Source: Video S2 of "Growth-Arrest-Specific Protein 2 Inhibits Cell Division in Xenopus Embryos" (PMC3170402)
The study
The authors ask whether Gas2, a protein with a putative actin-binding CH domain and a tubulin-binding Gas2 domain, has a role in cell division. They use Xenopus laevis embryos and oocytes.

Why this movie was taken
Fertilized eggs were allowed to complete their first division, then one cell of each 2-cell embryo was injected in the cytoplasm with purified full-length mouse Gas2 protein (25 ng, in PBS). The other cell was not injected and serves as an internal control. A companion movie shows embryos injected with BSA instead. This is a single-panel colour movie of several whole embryos, taken through a 2.5X objective, with no fluorescent marker. The darker side of each embryo is the animal pole and the lighter side the vegetal pole. Embryos are about 1 mm across. One frame was recorded per minute, so 69 frames cover about 68 min; playback is 10 frames per second. The frames shown have no printed clock, scale bar or mark of which cell was injected.

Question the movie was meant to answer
How do the cells of each embryo behave over time when one of its first two cells has received Gas2 protein?

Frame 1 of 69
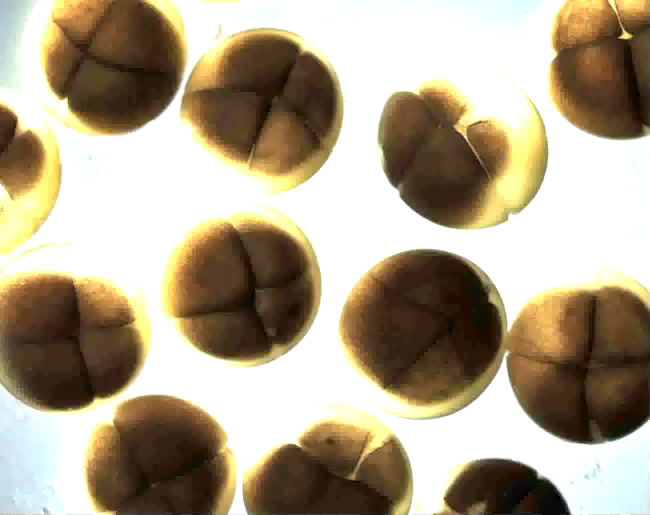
These are Xenopus embryos in early cleavage, when each huge, yolky egg is partitioned without growth. In normal embryos, maternal cyclin B-Cdk1 drives near-synchronous cycles, roughly 25 to 30 minutes each at room temperature, with essentially no gap phases. Each mitosis leaves microtubule asters that position the next furrow. Cortical actin and myosin then draw the furrow in from the animal pole, while microtubule-guided vesicle fusion adds new membrane between the daughters. Gas2 could bind both actin and tubulin, so excess protein might disturb the cycle, the spindle and asters, or the furrow. The uninjected half of each embryo runs the same clock as its internal control, and 68 minutes should cover about two rounds.

Most embryos now appear to be at about the four-cell stage: two furrows cross the pigmented animal cap, so both original halves have apparently divided at least once since the first cleavage. In a few, the blastomeres have parted over a pale, pigment-free strip, probably newly inserted membrane. The enlarged embryo has faint, shallow boundaries meeting off-centre, perhaps because it is tilted or its furrows are less deep. Neither half can yet be identified as injected, and no clear arrest is evident; the test is whether sister halves keep dividing together.

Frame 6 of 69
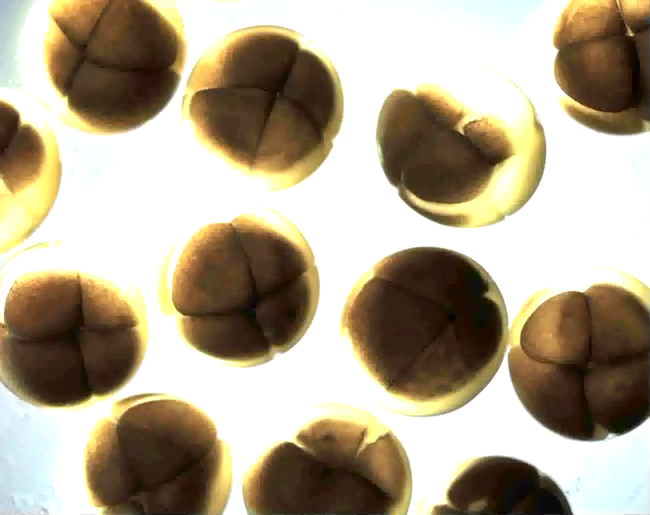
Third cleavage is becoming visible in several embryos. Here the furrows run around the embryo, cutting smaller animal cells from larger yolky vegetal cells. The tilted embryo shows this best: between the first two frames the edge of its large pigmented blastomere sharpens into an arc, leaving a pale vegetal crescent outside. A similar arc forms below a pigmented cell of the upper-right embryo at about frames 3 to 4. In normal *Xenopus* the yolk keeps nuclei and spindles nearer the animal pole, so this furrow lies above the equator. An actomyosin band probably draws it inward.

In the leftmost, central and rightmost embryos, quadrants on one side only also round up inside a pale rim, while the opposite pair keeps its old outline. In BSA-injected embryos the same arc comes one round after the four-cell stage, so the rim is probably third cleavage seen from above. That would make the two halves already unequal, although a latitudinal furrow can hide below the animal cap.

The pale gaps between some blastomeres also narrow, probably as the daughters press together or change shape. The enlarged embryo shows no clear new furrow, only sharper existing boundaries.

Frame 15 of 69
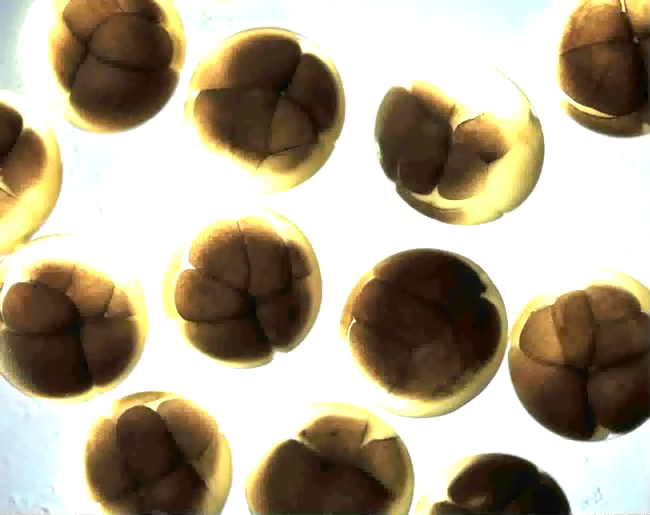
A further round of cuts now splits the embryos into halves that behave differently. In the leftmost whole embryo, both blastomeres on one side are cut within about four minutes, from frame 8, while the adjacent pair stays smooth and undivided. The central embryo does the same, and the rightmost and top-centre embryos follow at about frames 13 to 15. Adjacent quadrants can come from one first-cleavage blastomere, so this fits Gas2 delaying or blocking the injected half while its control half keeps time. That lineage is inferred, and a furrow on a hidden face could mimic the lag.

The cells now cut are the ones that had rounded up inside a pale rim, and in the tilted and upper-right embryos they are the cells the arc had just set apart. So this is probably fourth cleavage. It follows the arcs by only about 7 to 12 frames, against 20 to 23 minutes in BSA-injected embryos; the whole scene jumps between frames 7 and 8, so minutes may be missing there.

The dividing cells show normal cytokinesis: a faint line deepens, a pale slit of probably new membrane opens, then the daughters round up. In the enlarged embryo, a notch and a faint line entering the quadrant nearest the central embryo suggest a new furrow at about frame 14. Surface views cannot separate cycle arrest from furrow failure.

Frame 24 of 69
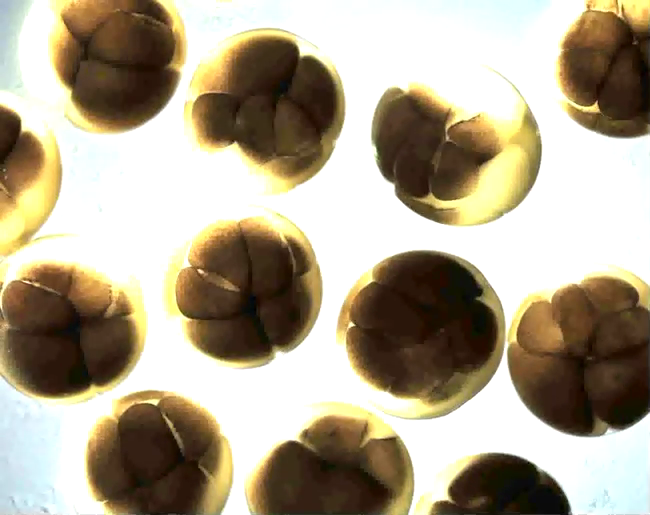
The control-like halves are completing this round, probably fourth cleavage, while their large neighbours still fail to cut. In the top-centre embryo, a smooth quadrant divides within about three minutes, next to a quadrant already furrowing at the last note; its other two quadrants stay whole. The rightmost embryo finishes its two cuts while the opposite pair remains undivided, and the central and leftmost embryos keep the same split. A lag now lasting about ten minutes or more in adjacent quadrants strengthens the case for Gas2 blocking or strongly delaying one first-cleavage lineage, though hidden furrows remain possible.

Late in the interval, pale slits open along the newly cut boundaries in the central, leftmost and lower-left embryos, probably as new membrane is exposed and blastomeres round up.

The upper-right embryo's pigmented animal cell also divides, at about frames 15 to 18, and a faint furrow then begins in its paler vegetal partner. The enlarged embryo joins the round: its notch extends into a furrow across one quadrant and a second boundary appears in the neighbouring quadrant, while its other two quadrants stay whole. It therefore probably shows the same half-embryo block. Nuclei are invisible, so cycle arrest and failed cytokinesis remain equally open.

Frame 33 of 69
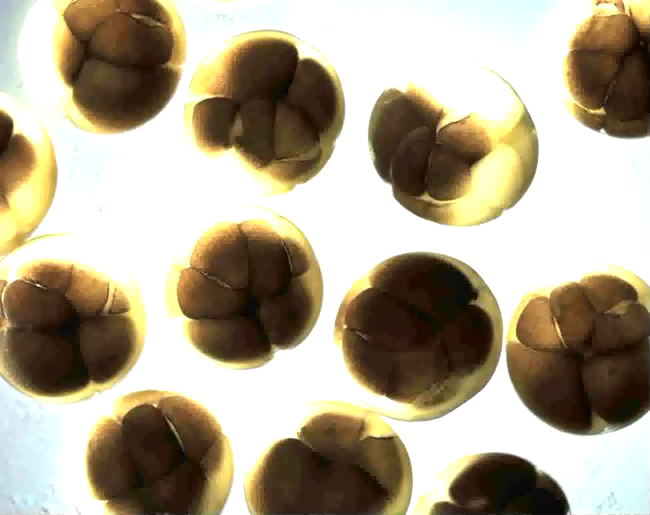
The control-like halves appear to be between rounds, probably between fourth and fifth cleavage: over about nine minutes I see no clear new furrow in the leftmost, central or rightmost embryo. In the central embryo the pale slit narrows to a line as the daughters press together, as expected when the cortex relaxes after cytokinesis. The rightmost embryo runs later, opening slits between its recently divided cells, probably exposing newly inserted membrane.

Other cells finish the last round late. The pale vegetal cell of the upper-right embryo deepens its cut by about frame 27, roughly ten minutes after its pigmented animal partner, which fits yolk slowing vegetal furrows (PMC10978805). The tilted embryo also splits another pigmented blastomere.

The large neighbouring pairs in the leftmost and rightmost embryos use this same window without cutting. Their lag is now about 20 minutes or more, much of a normal cycle, which favours a strong delay or block over slight asynchrony. Their existing boundaries stay sharp, so failure to start a new furrow fits better than loss of old ones.

In the enlarged embryo, the marginal notch closes to a short pale slit as the two new daughters press together; the line between them persists, so this is not regression.

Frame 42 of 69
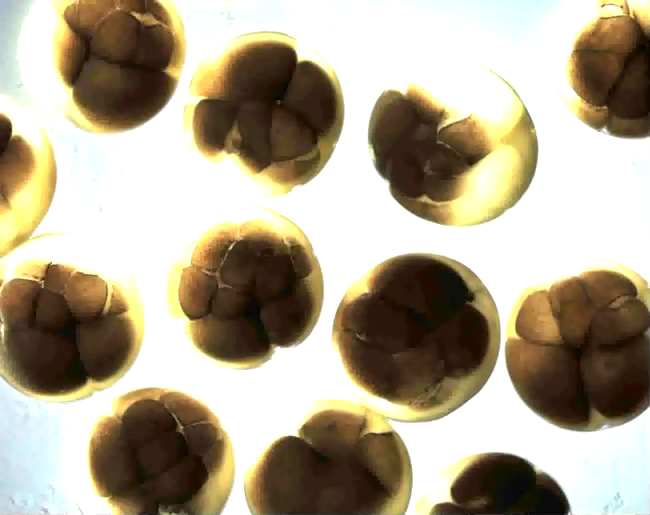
The control-like halves enter their next round, probably fifth cleavage, while their large sister cells still do not divide. In the central embryo, faint furrows at about frames 37 to 39 become pale-lined cuts within three minutes, separating inner from outer cells, yet the two large neighbours remain whole. The leftmost embryo repeats this split, the upper-left embryo cuts a cell beside a large smooth one, and the lower-left and tilted embryos cut cells too. This comes roughly 30 minutes after the previous cuts in the same halves, so they keep a regular, though not especially fast, Cdk1 rhythm and the shared medium is not stopping division.

The large pairs have now visibly missed two rounds, and probably third cleavage before them, which argues for a sustained block rather than a short delay and fits Gas2 acting in one lineage. They could be arrested in the cycle, or still cycling without signalling a furrow.

The rightmost control-like half, about five minutes later in the previous round, only presses its daughters together, so its own clock is probably not yet due. The enlarged embryo gains no clear furrow.

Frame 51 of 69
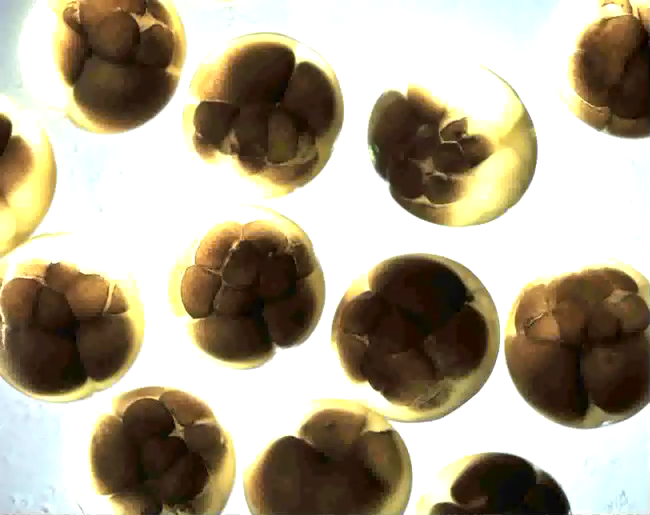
The rightmost embryo's control-like half now enters its next round, probably fifth cleavage, roughly 30 minutes after its previous cuts, so its earlier quiet was a clock phase and not an arrest. A faint furrow crosses its outer, paler blastomere around frame 44 and becomes a sharp pale-lined cut within a few minutes; a neighbour is being split by the end. The two large cells beside them stay whole, a second visibly missed round. Because the block follows the same half in embryos running at different times, a lineage-restricted cause such as injected Gas2 fits better than a shared disturbance.

The top-centre embryo repeats this contrast, its smaller cells subdividing beside two undivided ones, and the tilted embryo cuts a pigmented blastomere near its vegetal side.

The enlarged embryo also divides again: at about frames 47 to 50 its already cut half separates into small outer and larger inner cells, some 34 minutes after its first new furrow, while its two largest cells stay smooth. It is thus a later-running version of the same split, not a stalled embryo. The large cells keep their old boundaries, but whether their nuclei still cycle remains unknown.

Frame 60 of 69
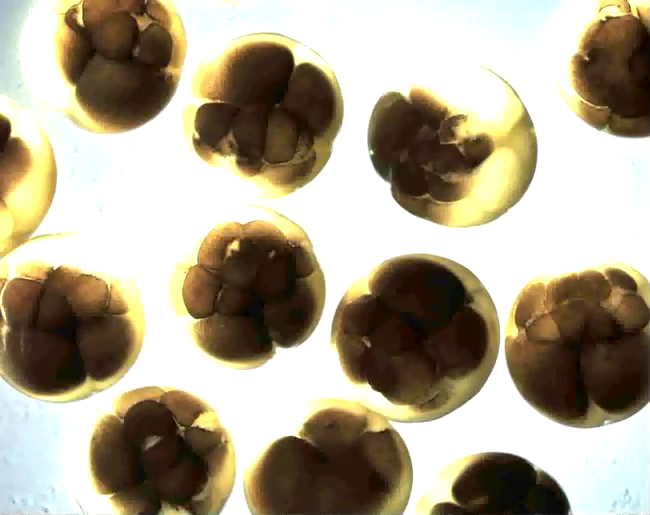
The rightmost embryo's control-like half completes its round, probably fifth cleavage, within about the first three to six minutes. Cuts spread to its outer cells, and the daughters round into a cap of small, distinct blastomeres. The two large cells beside them stay smooth and undivided, so the size gap between the halves widens, because cleavage partitions existing cytoplasm without growth. The upper-right embryo follows at about the same time: a pale notch opens at its margin and a pigmented cell is probably cut.

Embryos that divided earlier are mostly between rounds. In the leftmost, the slit between two daughters narrows as they press together, and the boundary between its inner cells fades. Small pale gaps open or widen among inner cells of the central and lower-left embryos, probably exposing unpigmented new membrane as neighbours pull apart; without clear new cuts, I would not count these as divisions.

The large cells keep their boundaries and gain no furrows, now about 50 minutes after their leftmost and central neighbours were first seen to be cut. This supports a sustained block, with Gas2 the likely cause, but not its mechanism: arrested nuclei and nuclei cycling without cytokinesis would look the same here. In the enlarged embryo the new small cells round up beside the two large ones.

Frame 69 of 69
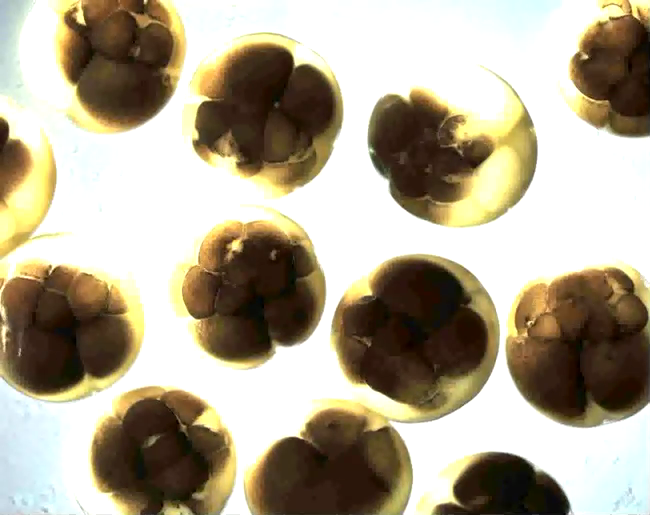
Every embryo is now essentially between rounds: I see no clear new furrow in either half during these nine minutes. In the leftmost embryo's control-like half, a pale line sharpens between an inner cell and the smaller outer cell beside it around frames 63 to 65. This is the boundary cut about twenty minutes earlier, which had faded while the daughters pressed together and now reopens, so it is not a new division. The cells of the embryo at the upper-right corner and the small cells of the enlarged embryo stand out more sharply, probably as they round up after their recent cuts. The rightmost control-like half flattens its inner daughters together and their boundaries soften.

This pause is expected. The visible rounds in the leftmost and central control-like halves were about 30 minutes apart, so their next cuts would fall at about the end of the recording or just after it. Quiet in a dividing half is therefore a clock phase.

The large pairs are different, because they have stayed whole through two complete rounds of their neighbours, with old boundaries intact. This fits a lineage-restricted, sustained block of division by Gas2. Only nuclear or spindle staining could tell cycle arrest from failed cytokinesis.

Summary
Early *Xenopus* blastomeres split existing cytoplasm without growing. In normal embryos a Cdk1 oscillator times each mitosis, asters place the furrow, and actomyosin plus new membrane complete it. At 0 min most embryos had about four cells, so both original halves had probably completed second cleavage. Within about 5 min, arcs above pale vegetal crescents, probably third cleavage, appeared in the tilted and upper-right embryos, and pale rims appeared on one side only of the leftmost, central and rightmost embryos. From about 8 to 16 min the same halves cut again, probably at fourth cleavage, while the opposite pairs stayed whole. At 32 min they were mostly between rounds, their daughters pressed together. From about 37 to 54 min they divided once more, probably at fifth cleavage, with the rightmost and enlarged embryos later than the central one. Intervals of about 30 min between these two rounds indicate a running clock. After 60 min I saw no clear new furrow; old boundaries only reopened. The large pairs kept their boundaries and cut no visible furrow through 68 min, so one side became many small cells beside two large ones.

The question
In the clearest embryos, one pair of cells keeps dividing while its neighbours stop after about the four-cell stage and stay whole for roughly an hour. Frames 15, 33, 51 and 69 show this best in the leftmost, central and rightmost embryos. The upper-left, top-centre and enlarged embryos agree, but tilted or partly visible ones are ambiguous. The BSA movie, which starts at about the two-cell stage, shows no such split in its clearest embryos: all four visible quadrants cut within a few minutes of each other, about 20 to 23 min after their third-cleavage arcs. That argues against injection damage and for Gas2 as the cause of the half-embryo block. The injected cell is still unmarked here, so the lineage is inferred. The movie cannot distinguish cell-cycle arrest from failed cytokinesis.

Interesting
First, the large halves are already two cells at 0 min. If they are the injected halves, Gas2 spared second cleavage, perhaps because it needs time to spread or acts at one cycle stage. I am moderately sure; injecting labelled Gas2 at staged times would test this. Whether these halves also missed third cleavage is less certain, because that furrow can hide below the animal cap.

Second, I saw no clear repeated, abortive furrows in the blocked cells, and their old boundaries persist. This suggests that furrows fail to start, from missing mitosis or missing aster signals, rather than regress. I am moderately sure, since shallow or hidden furrows could escape this view. DNA and tubulin staining, Cdk1 assays and tracking of cortical contraction waves would separate these options.

Third, the lower-centre embryo shows almost no division on its visible face from frame 1 to 69. Both halves may be affected, perhaps by protein leaking through an incomplete first cleavage, or it may be damaged or its dividing cells hidden. My confidence is low; co-injecting a fluorescent dextran and imaging several sides would test it.

